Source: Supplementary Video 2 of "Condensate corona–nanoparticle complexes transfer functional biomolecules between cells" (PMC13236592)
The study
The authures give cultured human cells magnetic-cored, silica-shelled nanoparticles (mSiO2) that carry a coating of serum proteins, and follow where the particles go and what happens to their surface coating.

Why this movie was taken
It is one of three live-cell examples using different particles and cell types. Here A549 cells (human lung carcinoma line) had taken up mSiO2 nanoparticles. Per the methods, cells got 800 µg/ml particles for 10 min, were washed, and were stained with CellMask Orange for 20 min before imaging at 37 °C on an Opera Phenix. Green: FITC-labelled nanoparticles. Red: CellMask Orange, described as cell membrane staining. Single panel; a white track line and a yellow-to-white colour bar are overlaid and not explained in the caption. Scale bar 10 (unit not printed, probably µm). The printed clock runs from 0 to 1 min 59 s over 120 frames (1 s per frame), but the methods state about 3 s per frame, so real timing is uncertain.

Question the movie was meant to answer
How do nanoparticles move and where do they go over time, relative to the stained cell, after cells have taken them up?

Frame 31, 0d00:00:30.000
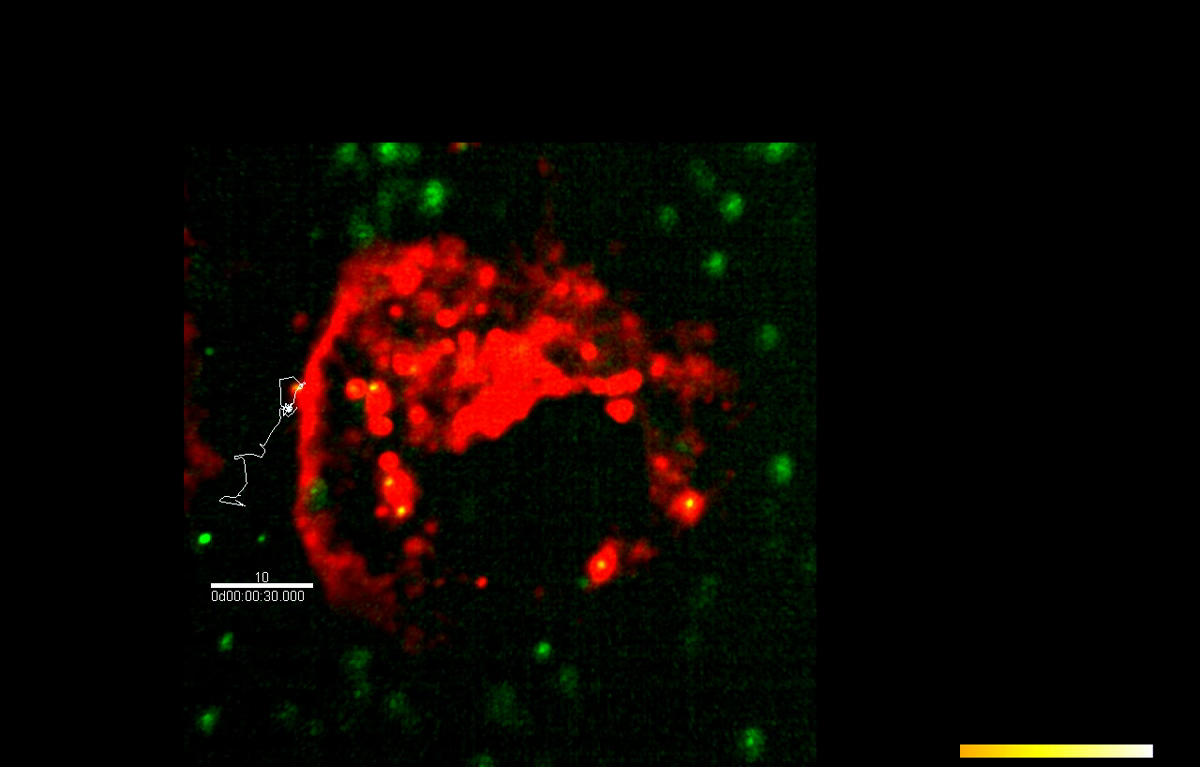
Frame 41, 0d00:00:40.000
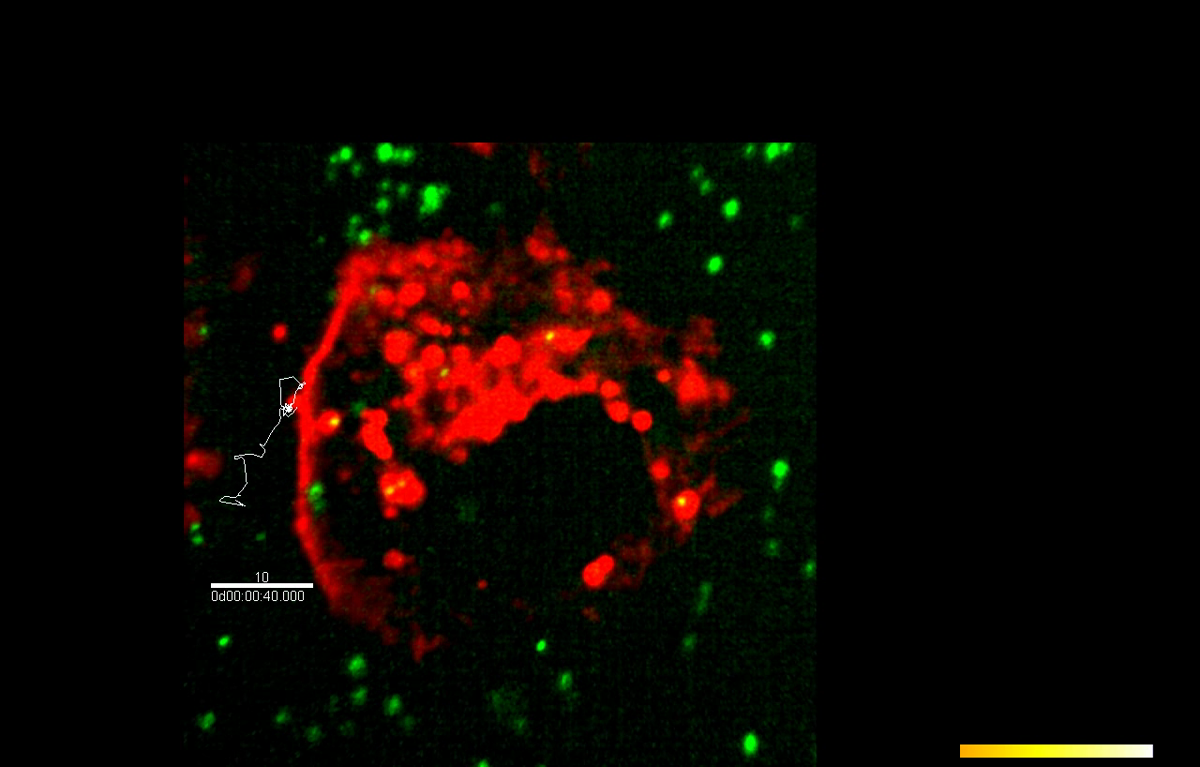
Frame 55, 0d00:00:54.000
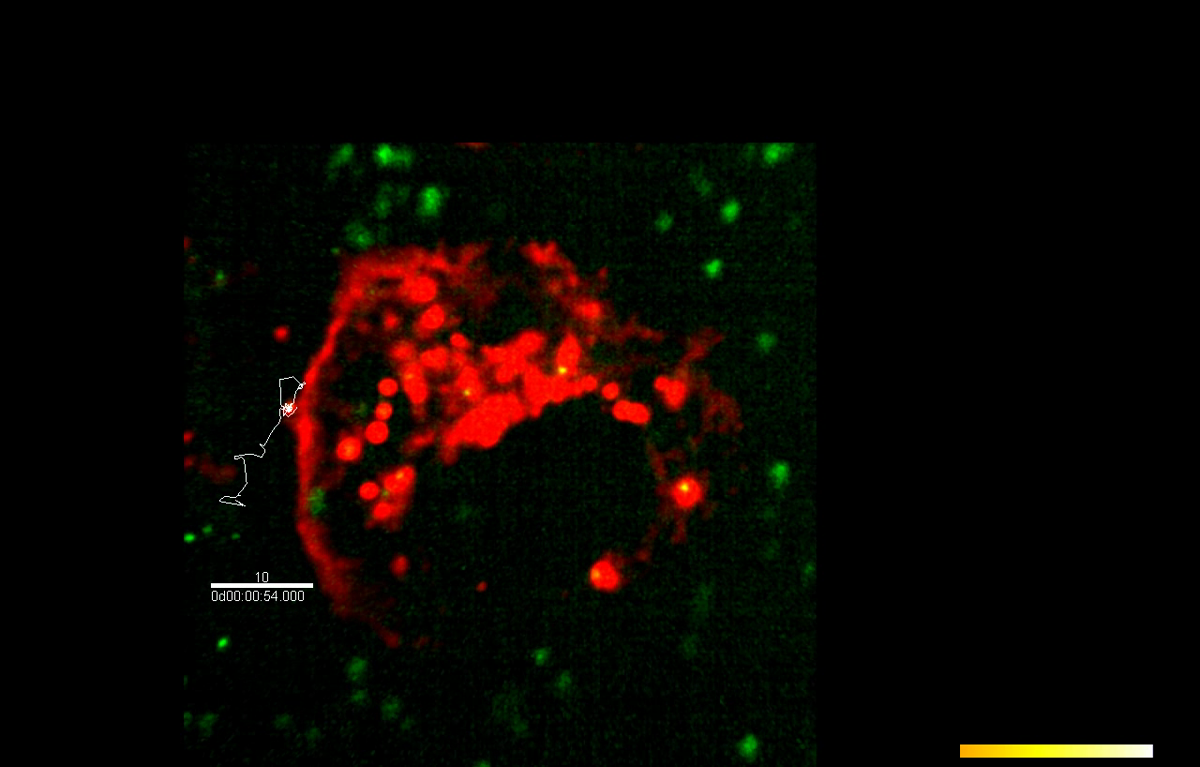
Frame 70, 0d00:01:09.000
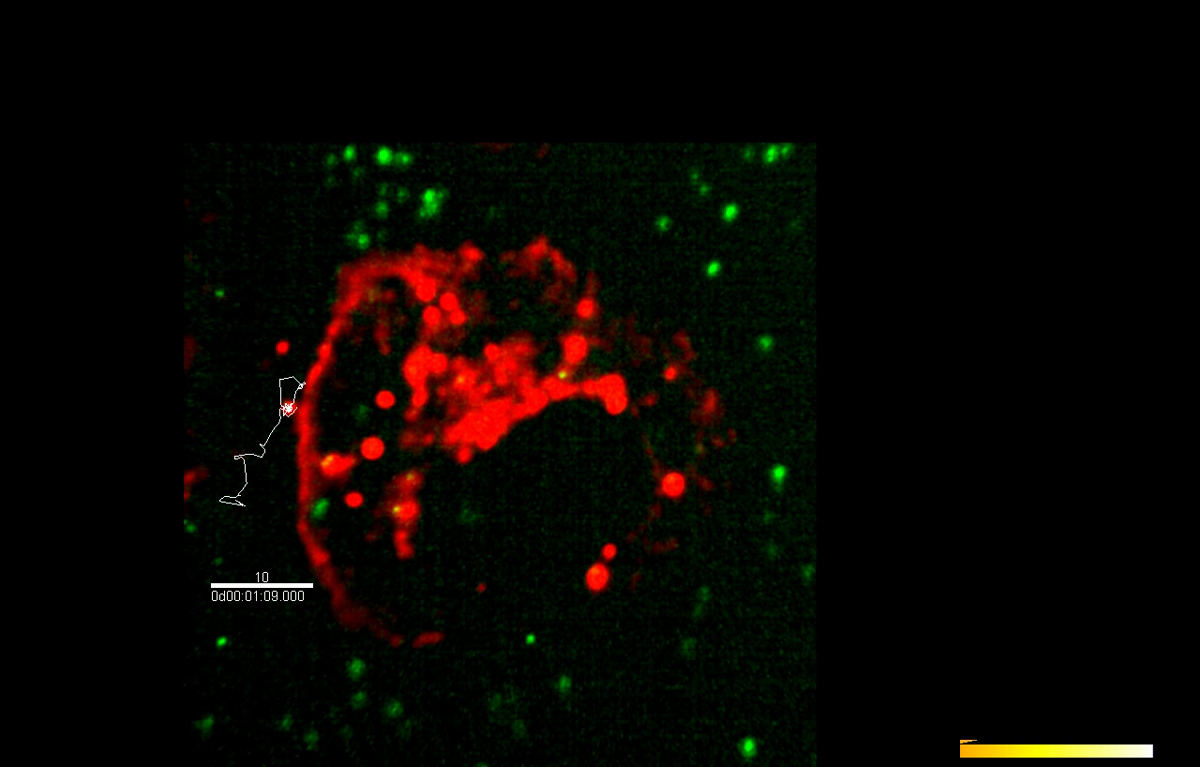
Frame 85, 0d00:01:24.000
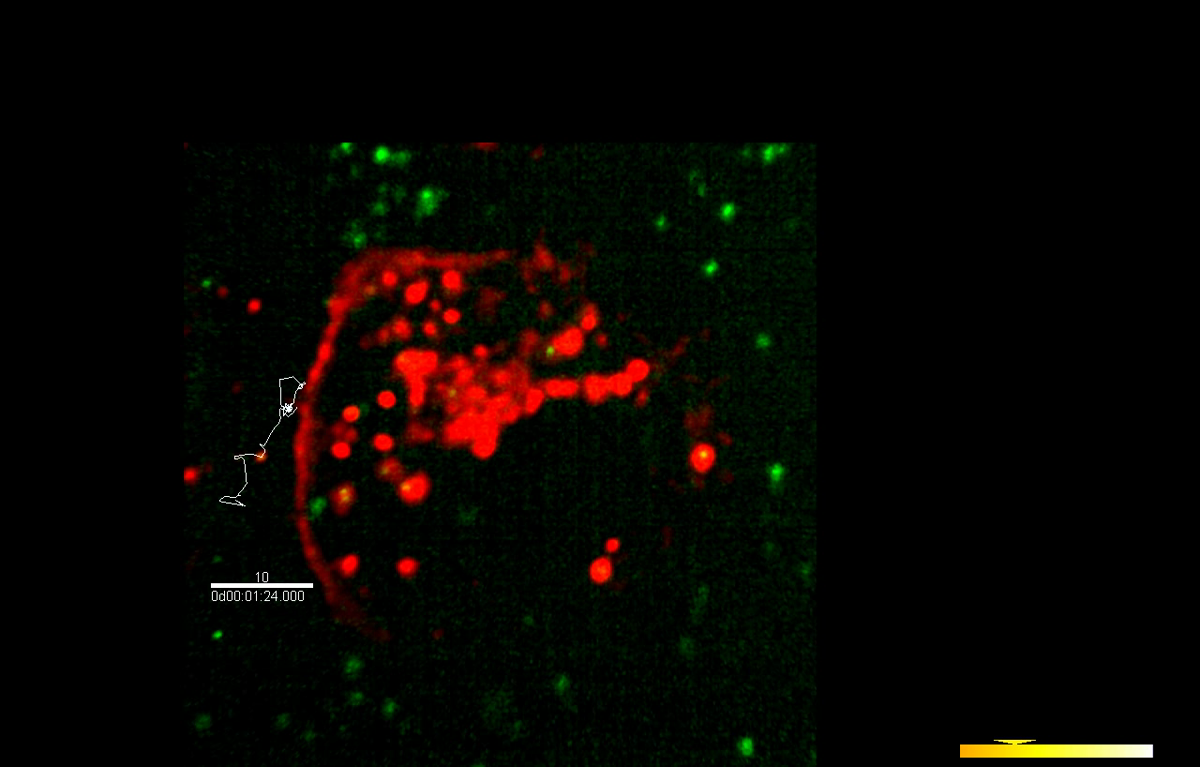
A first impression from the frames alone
A second, apparently particle-free CellMask body sits outside the same edge and later moves away. Seen: a round stained body with no clear FITC spot lies against the outer face of the edge by frame 35. It stands clear of the edge by frames 41-48, lingers within a few µm through about frame 72, then appears farther out by frames 82-85 (identity inferred across sampled frames). Other dye-bearing bodies appear farther out late in the movie. The notes treat the tracked particle as the one membrane-associated body leaving. If empty stained bodies behave the same way, dye on the tracked particle is not specific to particle expulsion. Inference: the cell may shed or release vesicles there with or without cargo, or both bodies may belong to a thin, nearly unstained neighbouring cell. Blurred stained patches, probably that neighbour, lie on this side in the early frames. The second reading would turn the apparent exit into traffic inside another cell.

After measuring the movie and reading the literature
Empty stained body lingers outside the cell edge
In one movie captioned as nanoparticle release, one membrane-stained body with no distinct nanoparticle signal hovers just outside the cell, on the only side where such bodies persist, so that space may belong to a neighbouring cell rather than to open medium.

Supplementary Video 2 is offered as a live example of an A549 cell releasing internalized silica nanoparticles. The first reader noticed a second stained body, apparently empty, outside the same edge. What follows concerns one body and one tracked particle beside one edge. What the space contains cannot be tested directly: that needs differently labelled neighbours in 3D.

The body is real. After drift correction it was located in 52 of 54 frames, about 1.3 µm across. Its green signal lies within the range of empty spots, though on average slightly above its surroundings (+0.72 grey levels, p = 0.016), so a very dim particle is not excluded. It does not start at the edge: it comes into focus about 2 µm outside, touches the edge in frame 35 only, and returns to about 3 µm away. After frame 82 it jumps outward, and the best candidate in frame 86 is back near the cell's upper edge.

A vesicle drifting in medium should wander much faster. The body moves instead like stained bodies inside the imaged cell: its one-frame squared displacement is 0.55 µm², against a median of 0.50 in eight inside tracks that range widely. Stained bodies outside the cell persist only on the left; elsewhere there are none in the last 90 frames. Nanoparticle spots on the left also move more, in six of eight tracks, and blurred patches at the border show a neighbour. I infer, at about even odds, that a thin, nearly unstained part of that neighbour fills the gap. No such margin is visible, but the display is clipped to black. A tethered vesicle or debris is the main rival, and the motion does not exclude it.

The tracked particle gives the firmer point. It is at the outer margin in frame 1, clear of the edge in seven of seven frames 5-11, rests there until about frame 74, then leaves. This clip does not display a crossing from inside to outside. It does not refute release, which rests on bulk kinetics and magnetic collection, nor dye on exported particles, supported by flow cytometry.

The authors already report particle-free CellMask-positive debris in A549 medium, though not in this movie. Sampled frames of Videos 1 and 3 show no similar body. Nanoparticle exchange through vesicles is known. The result is a modest caution about one illustrative movie.

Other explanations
1. Extracellular vesicle or membrane debris tethered to cell or glass, from either cell, about 0.33. For: particle-free CMO-positive debris/vesicles exist in A549 medium (Supplementary Fig. 7); tethering would explain slow motion. Against: steps up to 3.1 µm in one frame while tracked, and persistence of such bodies on one side only; neither excludes it.

2. Freely floating vesicle, about 0.03. Against: MSD only 2.9 µm² after 24 frames.

3. Bleb or process of the imaged cell with its neck out of focus, about 0.08. For: contact in frame 35. Against: round and separate in every other located frame.

4. Unrelated objects entering focus, about 0.06 for frames 36-82 (located in all 47 of those frames, similar size), but a real possibility for 83-86.

5. Imaging artefact: rejected. Drift is smooth, green does not follow red, frame differences never near zero.

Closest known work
Nearest, opened: PMC13236592 (the source), Supplementary Fig. 7: particle-free CMO-positive debris/vesicles from A549 cells. Same dye, cell and particle. Left as new: one such body followed live for 54 frames beside an edge, and the doubt about what fills that space in Video 2.

PMC8895114 (keyword passages opened): nanoparticles pass between cells freely or in extracellular vesicles, direct contact hardly involved. Same theme; a quantitative exchange assay with other particles. It speaks mildly against contact transfer.
PMC12415625 (keyword passages opened): some membrane probes internalize into puncta. Supports stained endosomes in general; uses CellMask Deep Red, not CMO.
PMC5699187 (not opened): lipophilic dyes including CellMask can confound vesicle uptake studies.
PMC9824409, PMC6861930 (not opened): polystyrene exocytosis/egress in A549.

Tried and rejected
A first link slid onto the cell rim after frame 36; its body numbers were discarded for a check. Early spot counts failed from a broken cell mask or picked up rim fringe; a check uses a fixed hull. Two hand-picked cell-associated bodies moved less than this one (lag-1 MSD 0.07 and 0.01 µm²), which went against the organelle reading; the wider set of 8 inside tracks puts it mid-range (4 of 8 at or above its lag-1 value). Automatic edge distances for the tracked particle fail in frames 2-4, 12 and 13 and pick the wrong spot in about 13-17; only frames 5-11 are counted. The lamella search is uninformative. Red mean falls about threefold (32 to 10), so falling counts over time are not read as biology.

